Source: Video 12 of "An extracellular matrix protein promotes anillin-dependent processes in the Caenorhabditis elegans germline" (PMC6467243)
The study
The authors ask whether the secreted extracellular matrix protein Hemicentin (HIM-4) and the actomyosin scaffold protein anillin (ANI-1) play a part in membrane organisation and cell division in the germline of living, anaesthetised young adult hermaphrodites, using mutants, RNAi and live confocal imaging.

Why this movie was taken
It is the him-4 mutant example in a set that also has control, ani-1(RNAi) and double-depleted germ cells. The worm carries him-4(e1266), a one-base insertion giving a premature stop codon. Green is NMY-2::GFP (non-muscle myosin II); red is mCherry::HIS (histone, marking chromosomes and nuclei). One panel, with the genotype printed at the top; the methods describe single central-plane spinning disk imaging. The printed clock (min:s) runs from -00:20 to 20:40, about 10 s per frame; zero is probably anaphase onset, but this is not stated for the movie. No scale bar is visible.

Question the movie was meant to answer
How do the chromosomes, myosin and cell boundary behave over time as a him-4 mutant germ cell divides?

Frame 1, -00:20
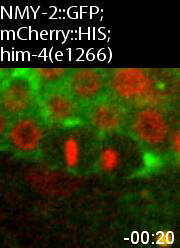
The tissue is the proliferating region of the C. elegans germline, a syncytium: germ cells line the gonad surface beneath a basement membrane, and each opens through an actomyosin-lined intercellular bridge into a shared central cytoplasm, the rachis. A germ cell normally aligns its chromosomes on a spindle, separates them, then assembles a contractile ring of NMY-2, stabilised by anillin, that partitions the cell while both daughters stay connected to the rachis. Hemicentin is secreted into the extracellular matrix. The experiment asks whether losing it, here through the him-4 stop codon, disturbs furrowing or leaves the new boundary unable to persist, which could produce a binucleate cell.

Two chromosome masses are condensed among interphase or early prophase neighbours, whose histone signal fills round nuclei. One forms a narrow bar, a metaphase plate seen edge-on; the other is shorter and more compact, and could be either a plate cut near its edge or one chromosome set from a neighbour finishing its own division. Faint myosin between them suggests two adjacent cells, although a single plane cannot exclude a shared cytoplasm. Myosin is sparse in their cytoplasm and concentrated in a patch beside the bar-shaped plate, and in a stronger one at the far end of the second cell. The bar-shaped plate's cell shows no furrow, consistent with a time just before anaphase.

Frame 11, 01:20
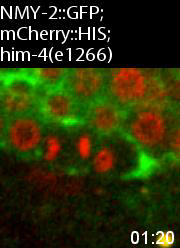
The bar-shaped metaphase plate has split, confirming that the clock starts near anaphase onset. It thickens by 00:10, is double by 00:30, and two sets are clear of each other by 00:50 and still moving apart. They remain roughly parallel with no lasting bridge visible, so cohesion was released and the spindle works in this mutant cell, probably through pole-directed pulling plus spindle elongation.

NMY-2 has not yet drawn in a furrow. The patch on the tissue-facing side lies over the spindle equator, but it was there before anaphase, so it may be pre-existing bridge or cortical myosin. A weak accumulation on the opposite side could be early equatorial recruitment.

The second chromosome mass does not divide: it grows rounder and dimmer inside, so it is probably a telophase nucleus decondensing, its sister perhaps out of plane; a plate tilting face-on remains possible. Myosin at that cell's far end spreads along the cortex, and no sharp boundary separates it from the approaching anaphase set.

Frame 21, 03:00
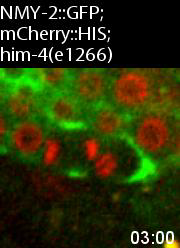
The dividing him-4 cell is assembling a contractile ring while its spindle keeps elongating. NMY-2 on the outer side, only faint at 01:20, strengthens into a distinct band by 03:00, opposite the tissue-facing patch, which has lengthened along the cortex. Both sit midway between the separating chromosomes, as expected for a ring cut in cross-section. This supports the equatorial recruitment I was unsure of, although the tissue-facing patch may still include older bridge myosin. Signals from the spindle midzone and astral microtubules probably activate RhoA here. The two bands have barely approached each other, so recruitment precedes clear ingression.

The sister chromosome sets move further apart in both directions, more slowly than in early anaphase, and remain compact. One now abuts the rounded nucleus, which stays clumpy and slightly enlarged, favouring decondensation over a tilted plate. No myosin-marked boundary separates them, so they may share cytoplasm, but NMY-2 does not label membrane directly, and a partition could be missed.

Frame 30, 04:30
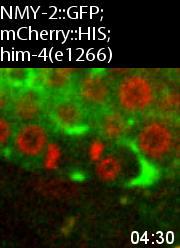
The him-4 cell is in late anaphase, with its contractile ring compacting but barely closing. The outer NMY-2 band shortens along the cortex and thickens into a rounded focus by 04:30, probably because myosin filaments slide and bundle actin locally, through continued equatorial recruitment, or both. The tissue-facing band stays long and strong. The distance between them shrinks very little, so myosin is in place without substantial ingression in this plane. That alone does not show a him-4 defect, because a pause between ring assembly and rapid closure can also occur in normal cells.

The sister chromosome sets separate only slightly further, so spindle elongation is nearly finished, and both stay compact. The adjacent nucleus now has a peripheral histone ring around a dark centre, perhaps a re-forming nucleolus, which strengthens the telophase reading over a tilted plate. NMY-2 still marks no boundary between it and the abutting anaphase set, while the far-end myosin wedge persists, leaving the shared-cytoplasm question open.

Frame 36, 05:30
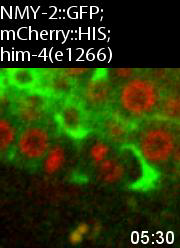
The him-4 cell's ring changes shape on its two sides while closing very little. The tissue-facing NMY-2 band, nearly flat at 04:30, bows toward the spindle midzone, and a faint myosin extension lies beneath it by 05:30, perhaps the start of ingression from that side. The band also continues into a cup around a neighbouring nucleus, so part of it probably belongs to that neighbour's cortex or the rachis lining. The outer focus instead spreads and weakens from about 04:50 without moving clearly inward.

This could mean that myosin is dispersing and the ring is failing on that side, but the plane seems to have shifted: other cells' myosin outlines sharpen at the same time and several nuclei fade. I would not yet call it regression.

The sister chromosome sets keep their separation. The one beside the rounded nucleus becomes rounder and less uniform, perhaps early decondensation. That nucleus dims, probably leaving the plane, and still no myosin boundary lies between the two.

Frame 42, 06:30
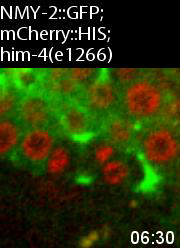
The him-4 cell's contractile ring is closing slowly while its nuclei begin to leave mitosis. From 05:50 the outer NMY-2 focus is compact and strong again and the cup around the neighbouring nucleus fades, both in step with nuclei returning to focus. The weakening at 05:30 was therefore mostly a focal shift, not ring failure. The faint extension beneath the tissue-facing band fades, but the band's inward advance does not reverse: its inner edge is still moving toward the midzone after focus returns. Compared with the last sharp view at 04:30, the opening between the two sides is narrower by about a seventh, most of it from the tissue-facing side, so early ingression is under way.

The sister sets move apart only slightly. The one away from the rounded nucleus swells into an oval with dim patches inside, suggesting decondensation, while its sister remains more compact. Nuclear exit is therefore beginning while the ring is still wide, which could mean that the cortex gives little net tension or much resistance, though slow normal closure is possible. The rounded nucleus again shows a clear histone ring, confirming that its dimming was focal, and no myosin boundary separates it from the abutting set.

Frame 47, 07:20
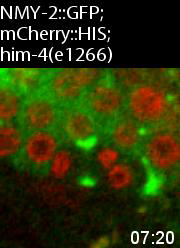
The him-4 cell's contractile ring keeps closing, and the tissue-facing side leads. That NMY-2 band shortens, thickens and tilts, and the outer focus stays compact. Relative to the nuclei, which drift together, both move inward, the tissue-facing side by more, so the opening between them narrows by about an eighth. Continued sliding and bundling of actin by myosin would probably produce both the compaction and the approach. Several neighbouring nuclei also come into better focus toward the end, so part of this narrowing could come from cutting the ring at a different level.

The sister chromosome sets separate by only a few per cent, so spindle elongation has effectively stopped. The set touching the rounded nucleus becomes fuller and broader, suggesting that it too is starting to decondense, after its sister. The rounded nucleus keeps its histone ring and dark centre, and NMY-2 still marks no boundary between the two. With most of the ring's width still open, slow closure and eventual failure both remain possible.

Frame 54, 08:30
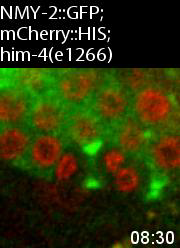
The him-4 cell is now closing its contractile ring, slowly but measurably. Against the nuclei, which drift together, both NMY-2 foci move inward and the gap narrows by nearly another tenth, with the tissue-facing side advancing further. That side changes from a tilted band to a wedge pointing at the midzone, the shape expected as myosin pulls in a folding cortex. Because narrowing continues in the same direction as before, real ingression is now likelier than a shift in cutting level. A faint NMY-2 strand beneath the wedge, clearest by 08:30, may be part of the ring grazed by the plane, but an earlier one did not last.

Both sister nuclei continue leaving mitosis without separating further: the far one opens a dim centre within its oval, and the one touching the rounded nucleus becomes patchy. Still no myosin boundary divides those two. The neighbour's far-end myosin thins and dims, perhaps dispersing or leaving focus. Most of the ring remains open, so completion is undecided.

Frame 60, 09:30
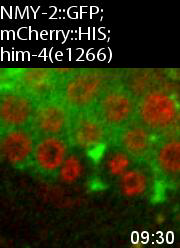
The him-4 cell's ring keeps closing slowly, and the tip of the tissue-facing side probably advances more than the outer side. After allowing for the drift of the nuclei, that NMY-2 wedge moves inward and deepens to a sharper point. How far the outer focus advances is less certain, because it dims a little as it changes from a compact oval to a small triangle. Its tip points toward the midzone and its base spreads along the outer cortex, probably because the cortex is beginning to fold there too. The gap narrows by roughly another tenth.

The faint NMY-2 strand between the two sides fluctuates but persists, unlike the earlier one, so a genuine link, such as part of the ring grazed by the plane, is likelier. Uneven ingression could reflect different resistance or anchorage at the rachis and outer surfaces, but normal furrows can also be asymmetric.

The sister nuclei hold their spacing. The far one rounds up around its dim centre, while the other remains compact and patchy, still without a myosin boundary against the ring-shaped nucleus.

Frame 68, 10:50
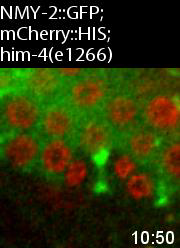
The him-4 cell keeps constricting, and the outer side now contributes as well. After allowing for the drift of the nuclei, both NMY-2 foci advance by similar small amounts, and the gap between them narrows by roughly another tenth. The outer focus loses its wide base on the cortex and becomes taller and more compact, probably because myosin is being drawn inward along the folding furrow. The tissue-facing wedge keeps its tip toward the midzone. Closure is therefore less one-sided than at 09:30, which weakens the idea of a fixed difference in anchorage.

The NMY-2 strand joining the foci persists and becomes more continuous, as expected if more of the narrowing ring falls within the plane, but the ring may still be open above or below it.

The sister nuclei keep their spacing. The one touching the ring-shaped nucleus rounds up with dim patches inside, consistent with continued decondensation, and still no myosin divides those two. The neighbour's far-end myosin resolves into a thin strand ending in a bright outer focus, possibly its own furrow remnant.

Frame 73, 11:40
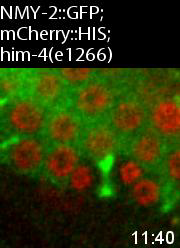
The him-4 cell's contractile ring keeps closing from both sides, and the furrow now looks like one connected structure across the midzone. After allowing for tissue drift, both NMY-2 foci move inward slightly and the gap between them narrows by roughly another tenth, so the slow pace holds. The strand joining them brightens, especially from 11:20, and both foci taper into it. This probably means that more of the shrinking ring lies within the optical section; a small shift in focus could add to it, and the strand alone does not prove a sealed partition.

The tissue-facing wedge becomes two-lobed, perhaps because myosin lines both folded faces of the furrow, or remains attached to the rachis-side cortex.

The sister nuclei keep their spacing while the one away from the ring-shaped nucleus becomes rounder, consistent with continued nuclear re-formation. The neighbour's far-end focus dims by 11:40, through dispersal or loss of focus. Still no myosin boundary separates the two abutting nuclei.

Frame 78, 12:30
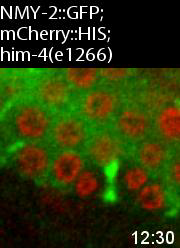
The him-4 cell's furrow keeps closing at its slow pace and is filling in between its two sides. The centres of the two NMY-2 foci come closer by about a tenth, mainly because their facing tips lengthen into the strand, which thickens and brightens, most clearly by 12:30. The weakly labelled stretch between them therefore shortens quickly. The tissue-facing wedge lengthens as its lobes become less distinct, and the outer focus narrows at its base. Myosin is probably concentrating along the deepening furrow as more of the narrowing ring enters the section. The strand still dips in intensity midway, and without a membrane marker a small opening or bridge could remain.

The sister nuclei hold their spacing, so the daughters are not visibly collapsing back together. The one touching the ring-shaped nucleus enlarges and develops a dim interior, in line with continued decondensation, while its sister stays round and patchy. NMY-2 still marks no boundary between the two abutting nuclei.

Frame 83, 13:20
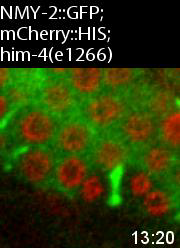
The him-4 cell's ring is now joined across the midzone by strong NMY-2 almost without a gap, so the furrow is probably near the end of its ingression. The strand stays thin until about 12:50, then thickens from 13:00 as the tissue-facing wedge stretches into a long taper. After allowing for tissue drift, most of this extension comes from the tissue-facing side. The outer focus stays compact, and the last narrow stretch now lies beside it rather than midway, so closure looks eccentric. Myosin on the two converging faces of the furrow probably merges here as the ring becomes too small to resolve. The broad tissue-facing end may mark cortex next to the rachis. Sealing remains unproven without a membrane marker.

The sister nuclei keep their spacing and show dim interiors, consistent with continued decondensation. The nucleus abutting one of them still has no myosin boundary with it, and that neighbour's far-end focus drifts toward the edge of the field.

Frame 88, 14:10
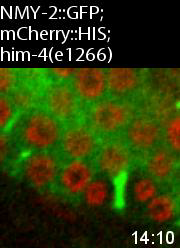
The him-4 cell's furrow has filled its last weak stretch, so NMY-2 now spans the division plane as one nearly even bar. The narrow neck beside the outer focus thickens by 13:40, and that focus loses its bulb shape as its base on the outer cortex narrows. The ring has probably become too small to resolve as two sides, with its myosin packed along apposed furrow faces, although out-of-focus signal could also hide a small opening. The whole bar shortens only slightly, so the main change is redistribution or merging of myosin rather than further rapid travel inward. Its tissue-facing end stays broad and tilted, consistent with an attachment to rachis-side cortex.

The daughter nuclei keep their spacing on either side and remain patchy with dim interiors, so nothing yet suggests that the furrow is regressing. Whether the partition holds depends on what follows: this strong myosin bar shows a consolidated furrow, not a sealed membrane. No NMY-2 boundary appears between the two abutting nuclei.

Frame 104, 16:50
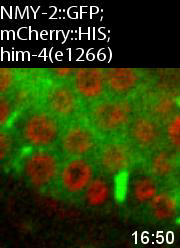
The him-4 cell's furrow shortens steadily through this interval, almost entirely from the outer side. From about 14:20 the outer end of the NMY-2 bar draws inward while its narrow middle fills out, and by 16:50 the bar has lost about a fifth of its length. Its tissue-facing end stays roughly in place beside the nuclei. The bar's brightly labelled area hardly changes, so it becomes shorter and thicker: myosin probably keeps contracting against an anchorage on the rachis side, folding the outer cortex inward and packing a similar amount of motor into less length. The signal is close to saturation, so added recruitment cannot be judged. Closure is now one-sided, after a period when both sides advanced.

The daughter nuclei hold their spacing, and the furrow shows no widening or splitting, so regression is not evident. Whether membrane seals the space left behind the outer end is unknown. The ring-shaped neighbour blurs, probably by leaving focus, still without a distinct myosin boundary against the adjoining daughter nucleus.

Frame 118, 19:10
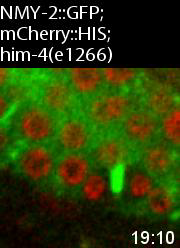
The him-4 cell's furrow holds, and its NMY-2 bar now shifts toward the tissue-facing side more than it shortens. Relative to the daughter nuclei, the outer end tapers and draws in, becoming blunt late in the interval, while the tissue-facing end extends by a similar distance until about 18:20. Net shortening is only about a twentieth, with a slight gain in width. The nearly closed ring is probably being pulled toward the rachis, perhaps as membrane zips up behind it. In germ cells dividing in young larvae, ring components become part of the rachis [PMC9669650], although how bridges are duplicated in adults is unsettled. A tissue-side anchorage with weak further contraction is an alternative, and NMY-2 alone cannot show whether membrane follows.

The daughter nuclei keep nearly the same spacing and show rounder, ring-like histone with dim interiors, although they remain smaller than their neighbours, so nuclear re-formation is probably incomplete. Neither furrow regression nor a binucleate cell is evident. The ring-shaped neighbour regains its dark centre, so its blurring was focal, and still no myosin separates it from the abutting daughter nucleus.

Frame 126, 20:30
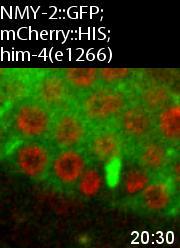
The him-4 cell's furrow stays in place, but its shortening has paused. Allowing for tissue drift, the outer end of the NMY-2 bar holds its position between the daughter nuclei and the bar gets no shorter. Its tissue-facing end instead extends slightly and becomes more slanted, with a small shoulder on one side. The myosin remnant is probably tethered there to cortex near the rachis, although a slight change in cutting level could give the same shape.

The daughter nuclei hold their spacing. The one beside the ring-shaped neighbour looks flatter and more irregular from 20:20, probably a different optical cut, since nothing else suggests recondensation. Still no myosin separates those two nuclei.

Over some twenty minutes, this mutant cell separated its chromosomes and gathered its ring into a compact bar, with no visible regression or binucleation of its daughters. Ring assembly and constriction can therefore proceed with him-4 mutated, but NMY-2 cannot show whether membrane sealed, and later failure remains possible.

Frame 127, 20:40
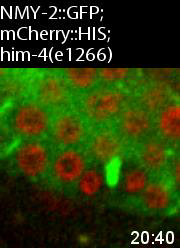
The him-4 cell does not visibly progress in these last ten seconds: its furrow remnant neither shortens nor loosens. The NMY-2 bar keeps its length, its slanted tissue-facing end and its place between the daughter nuclei, so the pause seen at 20:30 continues.

The daughter nucleus that looked flattened beside its neighbour is rounder again, which supports a different optical cut rather than recondensation. Its sister shows a rounder outline with a dimmer interior, while the neighbour loses its dark centre. Changes this quick, in different directions, are probably mostly focal. NMY-2 still marks no boundary between the two abutting nuclei.

The recording therefore ends with a compact myosin remnant separating two re-forming nuclei. Any him-4 defect in the stability of the partition would have to appear later, or in membrane this movie does not label, and whether closure is slower than normal needs the control movie.

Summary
Germ cells in this syncytial tissue divide by separating chromosomes on a spindle and then constricting an NMY-2 ring, while normally keeping a bridge to the shared rachis. The him-4 cell starts with an aligned metaphase plate (-00:20), which splits by 00:30, with sister sets clear of each other by 00:50. NMY-2 gathers on both sides of the spindle equator by 03:00. The opening has narrowed by about a fifth by 06:30, when one chromosome set already appears to decondense, and then keeps closing slowly. The tissue-facing side leads until about 08:30, both sides contribute by 10:50, and a strand joins them ever more strongly until NMY-2 forms one nearly even bar at 14:10. From about 14:20 the bar shortens from its outer end by about a fifth, then between 16:50 and 19:10 shifts toward the tissue-facing side. By 20:40 a compact remnant lies between two re-forming nuclei, with no visible regression.

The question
The movie answers this partly. The chromosomes align, separate without a lasting bridge, and re-form as two nuclei that stay apart (-00:20, 05:30, 10:50, 20:40). Myosin assembles at the equator, draws together, and fuses into a persistent bar between the daughters (03:00 to 14:10, then 20:40). In this single him-4 cell, then, ring assembly and constriction proceed, and no binucleate outcome appears within about 20 minutes. The pace looks slow: in the companion control movie the two sides join at about 05:10 and form a continuous bar by about 05:30, against roughly 12:40 and 14:10 here. With one cell per genotype, different cutting angles and no scale bars, this suggests a delay without establishing that him-4 loss causes it. The cell boundary is answered poorly: NMY-2 does not label membrane, the view is one plane, and nothing shows whether the partition sealed or lasts.

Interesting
The outer end draws in after 14:20 and the remnant then shifts toward the tissue side, which could place it beside the rachis. In larval germ cells ring components join the rachis, but how adult bridges are duplicated is unresolved [PMC9669650]. I am fairly confident of the motion, less of its meaning. Z-stacks with a membrane marker and labelled anillin, or laser cuts at either end, would test it.

One nucleus begins decondensing by 06:30, over six minutes before the ring's sides join. In the control cell a daughter nucleus opens a dim centre at about 05:00, just as the sides meet. Nuclear exit may therefore keep its schedule while furrowing lags; I am moderately sure of the order, but it rests on one cell each. Timing envelope reassembly against ring diameter in more control and him-4 cells would tell.

The daughter abutting the ring-shaped nucleus never shows a distinct myosin boundary with it. They might share cytoplasm, but NMY-2 is also weak between other neighbouring nuclei here, so its absence says little. The neighbour, probably in telophase at the start, may simply have divided nearby earlier, as adjacent mitotic cells in the adult gonad divide asynchronously [PMC9669650]. My confidence is low; three-dimensional membrane imaging and photoactivating a diffusible cytoplasmic protein would separate these.

